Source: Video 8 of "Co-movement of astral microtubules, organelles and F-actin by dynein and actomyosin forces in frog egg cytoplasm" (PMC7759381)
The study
The authors use actin-intact interphase cytoplasmic extract from Xenopus laevis eggs, in thin chambers (about 20 µm deep) between passivated coverslips. Microtubule asters grow from artificial microtubule organizing centers (MTOCs), which are 2.8 µm beads coated with an activating anti-Aurora kinase A antibody. They image how microtubules, organelles and F-actin behave, and test the roles of dynein and actin.

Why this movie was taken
To follow organelles around isolated, stationary asters under three conditions. Rows: control with intact F-actin (top); CytoD, Cytochalasin D, which fragments F-actin (middle); CC1 + CytoD, with p150-CC1 added to inhibit dynein as well (bottom). Columns: cyan, labeled Microtubules, is EB1-GFP, which marks growing microtubule plus ends; red, endoplasmic reticulum (DiI); yellow, mitochondria (TMRE). The printed clock runs from 3.0 to 9.6 min; time in the paper is counted from warming the sample, about the start of aster growth. Scale bar 50 µm.

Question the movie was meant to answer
How are the endoplasmic reticulum and mitochondria distributed as an aster grows, and does this depend on F-actin or dynein?

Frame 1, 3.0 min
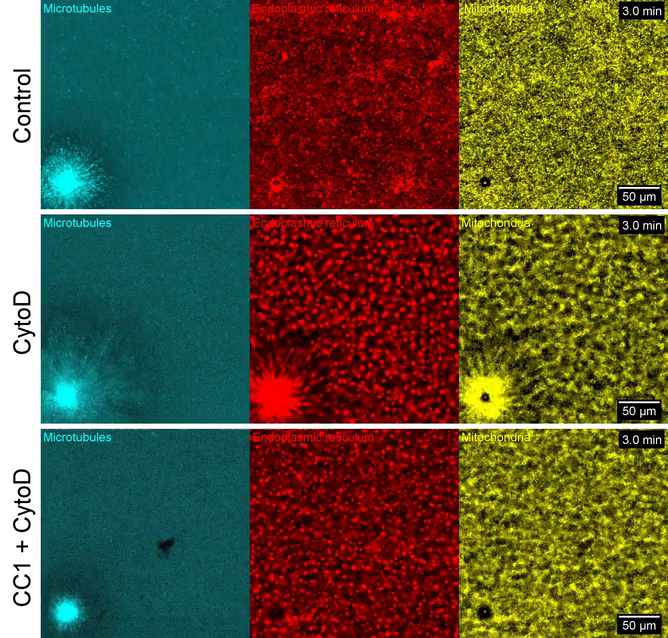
In this undiluted egg cytoplasm, microtubules grow outward from an anti-Aurora A bead, with minus ends toward the bead and EB1-bearing plus ends toward the periphery. Dynein walks toward minus ends, so organelles carrying it should be drawn inward, while kinesins, outward microtubule growth and anchorage to F-actin could oppose or restrain that movement. CytoD fragments the actin network, and p150-CC1 disrupts the dynein-dynactin interaction, so the three conditions test whether actin holds organelles in place against dynein.

By 3 min the conditions already differ. The control aster reaches roughly 45 µm, yet ER and mitochondria remain finely and almost evenly dispersed through it, with only a thin ER rim at the bead. With F-actin fragmented, both organelles have packed into a core of about 25 µm around the MTOC, and radial ER streaks lead into a depleted surround, consistent with transport along microtubules. This aster already spans roughly 95–100 µm, so it has also had more or longer tracks than the control. With dynein also inhibited, neither organelle has gathered at the bead, which suggests that dynein drives the accumulation, but this aster reaches only about 25 µm, so too few tracks could also explain it. ER and mitochondria are clumpier in both CytoD conditions, even far from the asters, so intact actin probably also keeps organelles finely dispersed independently of microtubules.

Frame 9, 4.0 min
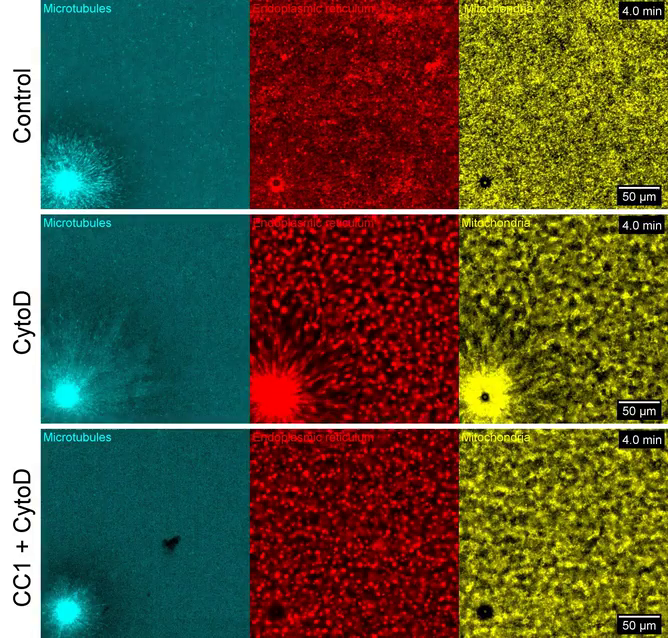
With actin fragmented, dynein appears to catch organelles as growing microtubules reach them. In CytoD the EB1-marked rays extend to roughly 115–120 µm. Beyond them the cytoplasm simply drifts as one sheet past the MTOC, but inside them ER turns and converges on the bead, and this inward-moving zone widens from about 60–70 to 90–100 µm. The depleted ring that lay at 60–70 µm has moved out to about 70–110 µm, while the region nearer the core has refilled. Both saturated cores widen from about 24 to 29 µm, so packing continues.

The control aster also advances, by about 15–20 µm, without visibly gathering organelles; only the thin ER rim persists. Aster growth alone therefore does not pull them in at this stage, as expected if intact actin restrains them.

The CC1 + CytoD aster has grown to roughly 40 µm, larger than the CytoD organelle core, yet its centre remains empty and the mitochondria-free spot widens slightly. That weakens the short-track explanation and favours loss of dynein pulling. Crowding by microtubules or residual plus-end transport might clear the centre. Its organelles drift with the surrounding cytoplasm, more slowly close to the bead, so the aster probably resists that flow without transporting them.

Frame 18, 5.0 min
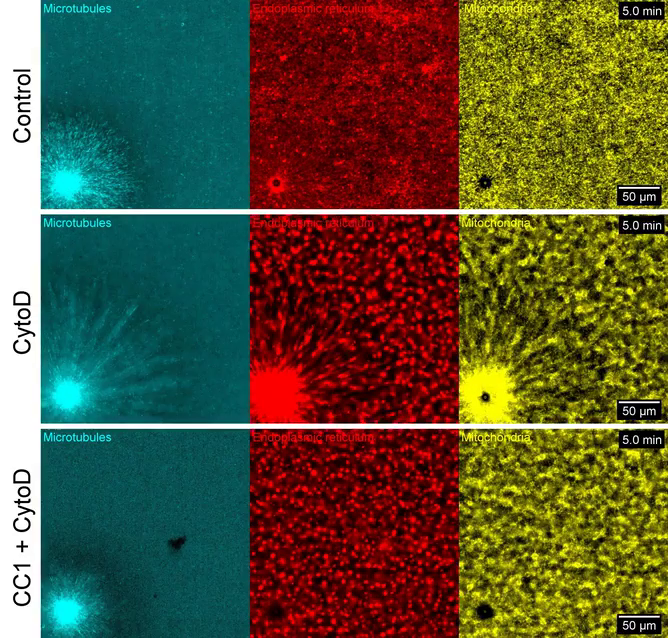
Dynein-driven gathering keeps spreading outward just behind the growing microtubules, and mitochondria now join it more clearly. In CytoD the microtubule array extends to roughly 140–150 µm, and its EB1 signal resolves into coarse, separate rays. ER converges on the MTOC out to about 120–140 µm, at several µm per minute, and its clumps stretch into radial streaks; mitochondria form similar streaks between depleted lanes but move inward somewhat more slowly. The depleted ring has moved out with this front, to about 110–150 µm. Microtubules have probably bundled or been drawn together with their cargo once actin no longer separates them. Both saturated cores widen from about 29 to 34–35 µm, an area gain of roughly 40%, so much of the cargo is arriving.

The control aster advances another 20–25 µm, to nearly 90 µm, with finer, more even plus ends. Its ER stays nearly even apart from the rim at the bead, and mitochondria show no clear gathering, so long tracks alone do not produce strong packing.

With dynein inhibited, the aster reaches about 60 µm, larger than the control at 3 min and wider than the CytoD core, yet organelles neither gather nor align. Short tracks now look still less likely to explain this, although sparser microtubules could contribute.

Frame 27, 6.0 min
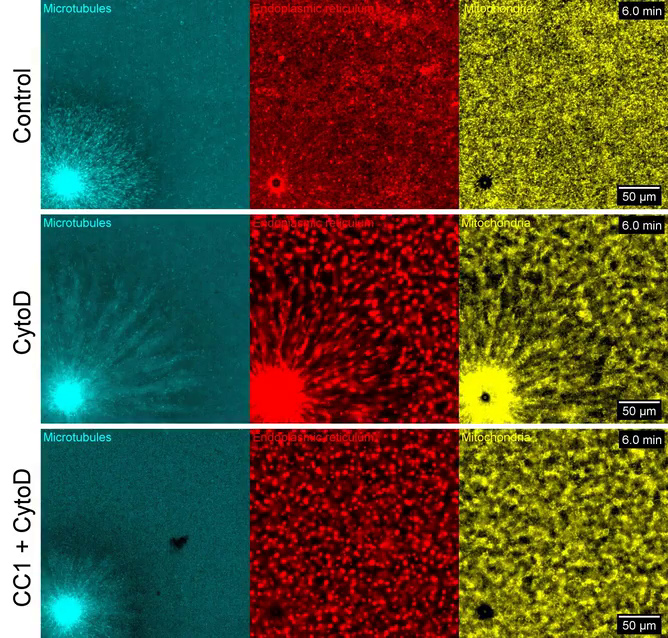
Dynein keeps drawing in organelles from farther out, so the actin-fragmented cytoplasm now shows a travelling zone of depletion with refilling behind it. In CytoD, ER is thinnest at about 130–160 µm, just inside the edge of the EB1 rays at roughly 160 µm, while the surround nearer the core, at 60–110 µm, has become richer in ER as cargo passes through. Inward speed is highest near that outer front, roughly 8–11 µm/min for ER, and falls to about 4 µm/min beside the core, so arriving material piles up. ER clumps farther out have stretched into radial files, and mitochondria leave patchy depleted areas in the same outer zone. Core widening slows, to about 37 µm.

The control aster passes 100 µm. ER beyond the rim is now about 10% richer within 60 µm of the bead than far away, with faint radial texture, so actin's restraint holds only approximately; mitochondria remain almost even.

The CC1 + CytoD aster reaches about 80 µm without inward gathering, further weakening the short-track explanation. Mitochondria there become clumpier even beyond the aster, so this coarsening needs neither microtubule contact nor, probably, dynein; organelle adhesion or remnant actin contractility could drive it.

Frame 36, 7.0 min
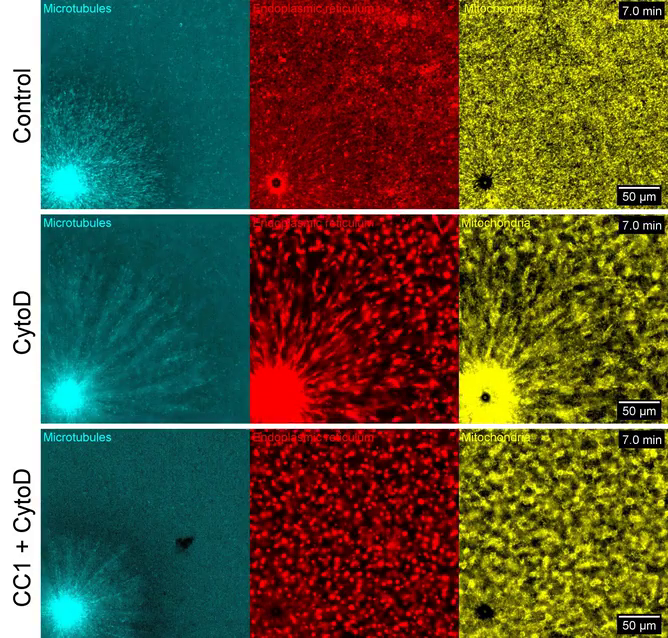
Dynein now supplies the CytoD aster from its outer cytoplasm. The inward-moving zone reaches about 170 µm or more, and ER beyond 150 µm, which had barely been drawn in a minute earlier, now heads for the MTOC. Distant ER clumps lengthen toward the centre, and mitochondria that lay in clumps and dark patches have been drawn into longer radial files. The depletion left at 130–140 µm has partly refilled while the thinnest zone has moved to about 170–190 µm, as expected if material streams inward behind the microtubule front. The core widens only to about 39 µm, although saturation may hide packing.

The control aster gains about 10–15 µm, reaching roughly 120 µm. ER shows faint radial texture and is now about 15% richer within 60 µm of the bead than far away, a mild net gathering beyond the rim. Mitochondria stay nearly even.

The CC1 + CytoD aster reaches about 100 µm with distinct rays, yet its organelles stay clumped and unaligned and its centre empty, so longer tracks still do not substitute for dynein. During this interval the cytoplasm beyond it slides past at roughly 10–20 µm/min, while organelles in its inner half scarcely move. The aster therefore appears to hold organelles against flow even when dynein cannot pull them inward.

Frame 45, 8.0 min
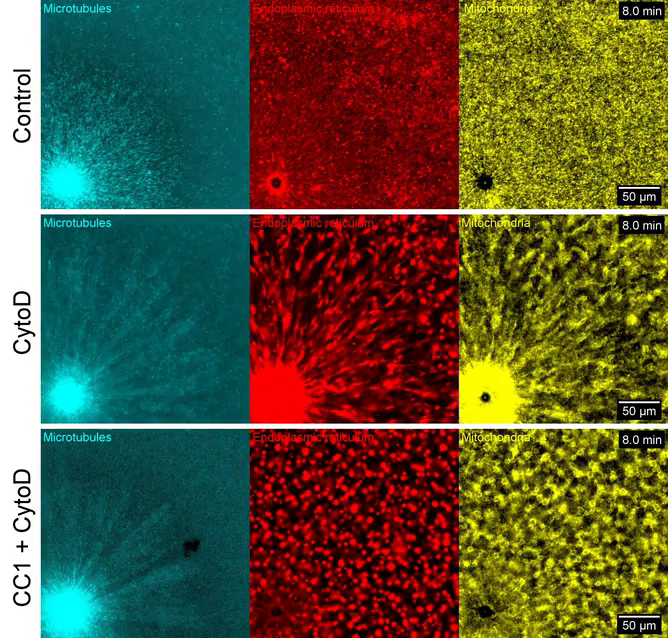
Dynein keeps reeling in organelles around the CytoD aster, and the pull now reaches most of the imaged cytoplasm. ER clumps that were compact at 7 min have lengthened into curved files pointing toward the MTOC, with round clumps left mainly at the far edge. Mitochondrial files persist, while dark gaps and a bright clump develop farther out, as expected if supply arrives in adhering patches. The cores barely widen, and the EB1 rays become fainter and more diffuse as the array spreads.

The control aster gains about 20 µm, to roughly 140–145 µm. ER is now about 20% richer within 60 µm of the bead than far away, and mitochondria about 10%, so intact actin slows gathering rather than abolishing it.

In CC1 + CytoD, the aster edge leaps from about 120 to 175 µm after 7.6 min. That far exceeds the 30 µm/min measured for plus ends in similar extract (PMC5207775), and the organelle pattern changes abruptly in the same step, so unrecorded time, perhaps about 3 min at the earlier growth rate, is the likely explanation. Even along these long tracks, ER and mitochondria remain clumped and unaligned away from the bead. Near the bead, ER is diffuse and mitochondria finer, perhaps because dense microtubules exclude large clumps.

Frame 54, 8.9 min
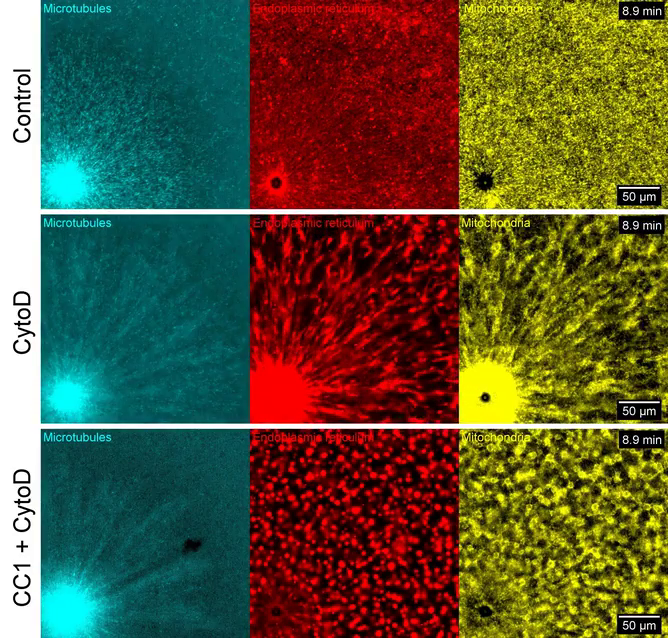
Dynein is still drawing organelles through the actin-fragmented cytoplasm, now across the whole imaged radius. In CytoD, outer ER clumps have stretched into longer files pointing at the MTOC, with wider empty lanes between them, while the ER at 120–160 µm has recovered toward its starting level as cargo streams through. Mitochondria align similarly, and the bright outer clump seen at 8 min has dispersed or been drawn into files. The cores widen to about 44 µm, so much of the cargo is still in transit or packing unseen within the saturated signal.

The control aster gains roughly 15–20 µm, to about 155 µm. Around its persistent rim, ER is now about a quarter richer within 60 µm of the bead than far away, with slightly clearer radial texture, so microtubules gather membrane slowly even with actin intact, without forming a dense core.

In CC1 + CytoD, the long rays persist, so they were not a momentary artefact, yet distant organelles remain clumped, unaligned and now almost motionless. The zone of diffuse ER and finer mitochondria around the bead becomes more distinct. Exclusion of large clumps by dense microtubules remains plausible, although clump break-up or residual kinesin-driven spreading could also produce it. A thin ER rim brightens right at the bead, perhaps a trace of remaining minus-end transport.

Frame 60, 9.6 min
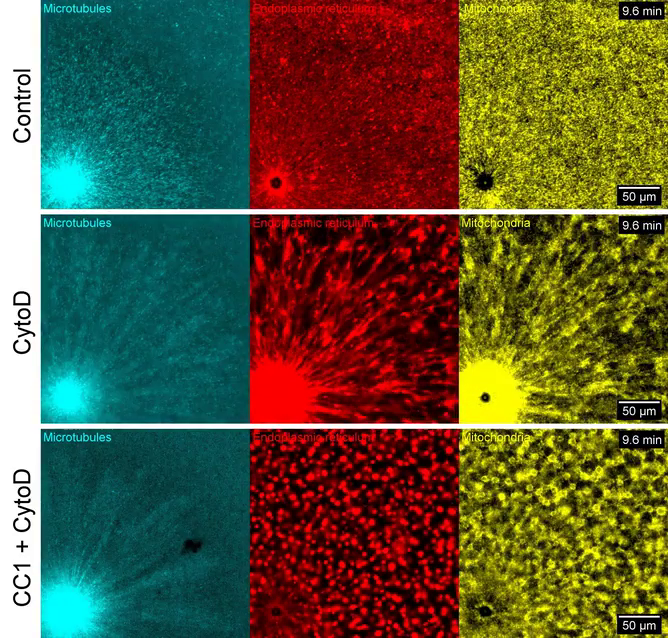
Dynein keeps hauling organelles inward along the actin-free aster, and the cargo becomes more finely drawn out as it nears the MTOC. In CytoD, ER files around the core are thinner, straighter and more continuous, and mitochondrial files still point at the MTOC with dark lanes between them. Both cores widen slightly, to about 46 µm. Organelles at the outer edge are still moving inward and remain radially aligned overall, with some rounder ER clumps at the far edge that are probably fresh cargo from beyond the field.

The control aster advances roughly 15 µm, to about 170 µm. Its ER rim and radial texture are a little clearer, and ER within 60 µm of the bead is about 30% richer than far away. Mitochondria gain only about 10% there and leave the bead itself clear, so intact actin permits slow ER gathering but no dense core.

In CC1 + CytoD, long rays persist without inward transport beyond the faint ER rim at the bead. Many mitochondria sit in ring-like shells around the ER clumps, and the two organelles are concentrated in the same aggregates, so mitochondria probably coat ER. Actin loss therefore lets organelles coarsen, while packing them at the centre appears to require dynein.

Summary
Microtubule asters grow from the MTOC beads and give dynein tracks along which to haul organelles inward, while intact F-actin appears to restrain that movement. Aster edges advanced at similar rates in all three conditions, about 19 µm/min in control and CC1 + CytoD and 22 in CytoD, close to the 20 µm/min reported for similar extract (PMC5207775), but from different starting sizes at 3.0 min: roughly 45, 25 and 95–100 µm. In control, ER built a central rim and became progressively richer within 60 µm of the bead, from no excess at 3.0 min to about 30% by 9.6 min, with faint radial texture. Mitochondria gained only about 10% and left a widening gap at the bead. With F-actin fragmented, both organelles were already packed at the MTOC by 3.0 min, and the saturated core widened from about 24 to 46 µm. Organelles turned inward as the microtubule front reached them, so a zone of depletion travelled outward from about 65 µm (3.0 min) to 170–190 µm (7.0 min) and refilled behind. ER moved at roughly 8–11 µm/min near the front and about 4 µm/min beside the core. With dynein also inhibited, organelles coarsened into clumps but neither aligned into files nor packed centrally, although the aster passed 100 µm by about 7 min. That aster leaps about 55 µm between 7.6 and 8.0 min, so recording time is probably missing there.

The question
Partly answered, with a clear main contrast. In control, ER and mitochondria stay broadly dispersed, with slow, mild ER enrichment (clear from about 6–7 min). Fragmenting F-actin permits strong central accumulation (already present at 3.0 min) and radial recruitment that follows the aster front (3.0–7.0 min). Adding CC1 prevents both, even when the aster equals the early CytoD aster in size (7.0 min), so packing depends on dynein and its extent on F-actin. Actin's effect is one of degree: in another control of the same study (Video 9), with intact F-actin, ER gathered strongly around the aster behind a depleted front. The movie does not show how actin opposes dynein: anchoring, gel resistance and co-movement all remain possible. It has one aster per condition, lacks CC1 alone, misses early CytoD packing, and its CC1 clock is doubtful after 7.6 min.

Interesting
1. In CC1 + CytoD, cytoplasm beyond the aster slides past the bead (fastest at 6.3–7.0 min), while organelles in the inner half of the aster scarcely move. The aster may resist flow as a porous gel, or bind organelles without dynein. The slowing is clear, its cause uncertain. Test: inert beads of several sizes, and imposed flow with and without microtubules.

2. With CC1 + CytoD, mitochondria form rings around ER clumps (visible by about 5 min, clearest at 8.0–9.6 min). Mitochondria and ER concentrate in the same aggregates from 3.0 min, which favours coating over simple exclusion. Contact sites or plain adhesion could hold them together. Test: merged high-resolution imaging, and disruption of ER–mitochondria tethers.

3. In control, the mitochondria-free gap at the bead widens and becomes spiky (3.0–9.6 min) while the ER rim strengthens. Dense microtubules or ER might exclude mitochondria, or ER might carry more active dynein. The gap is clear, its cause uncertain. Test: CC1 alone, and a mitochondrial dye independent of membrane potential.

4. EB1-GFP background is darker just beyond the growing edge in all three conditions. Similar halos appear with labelled tubulin in Videos 9 and 11, so the effect is not peculiar to EB1; growing microtubules may deplete soluble subunits faster than diffusion restores them. Confidence is moderate, because image processing could still contribute. Test: inert dextran alongside, and raw intensities.

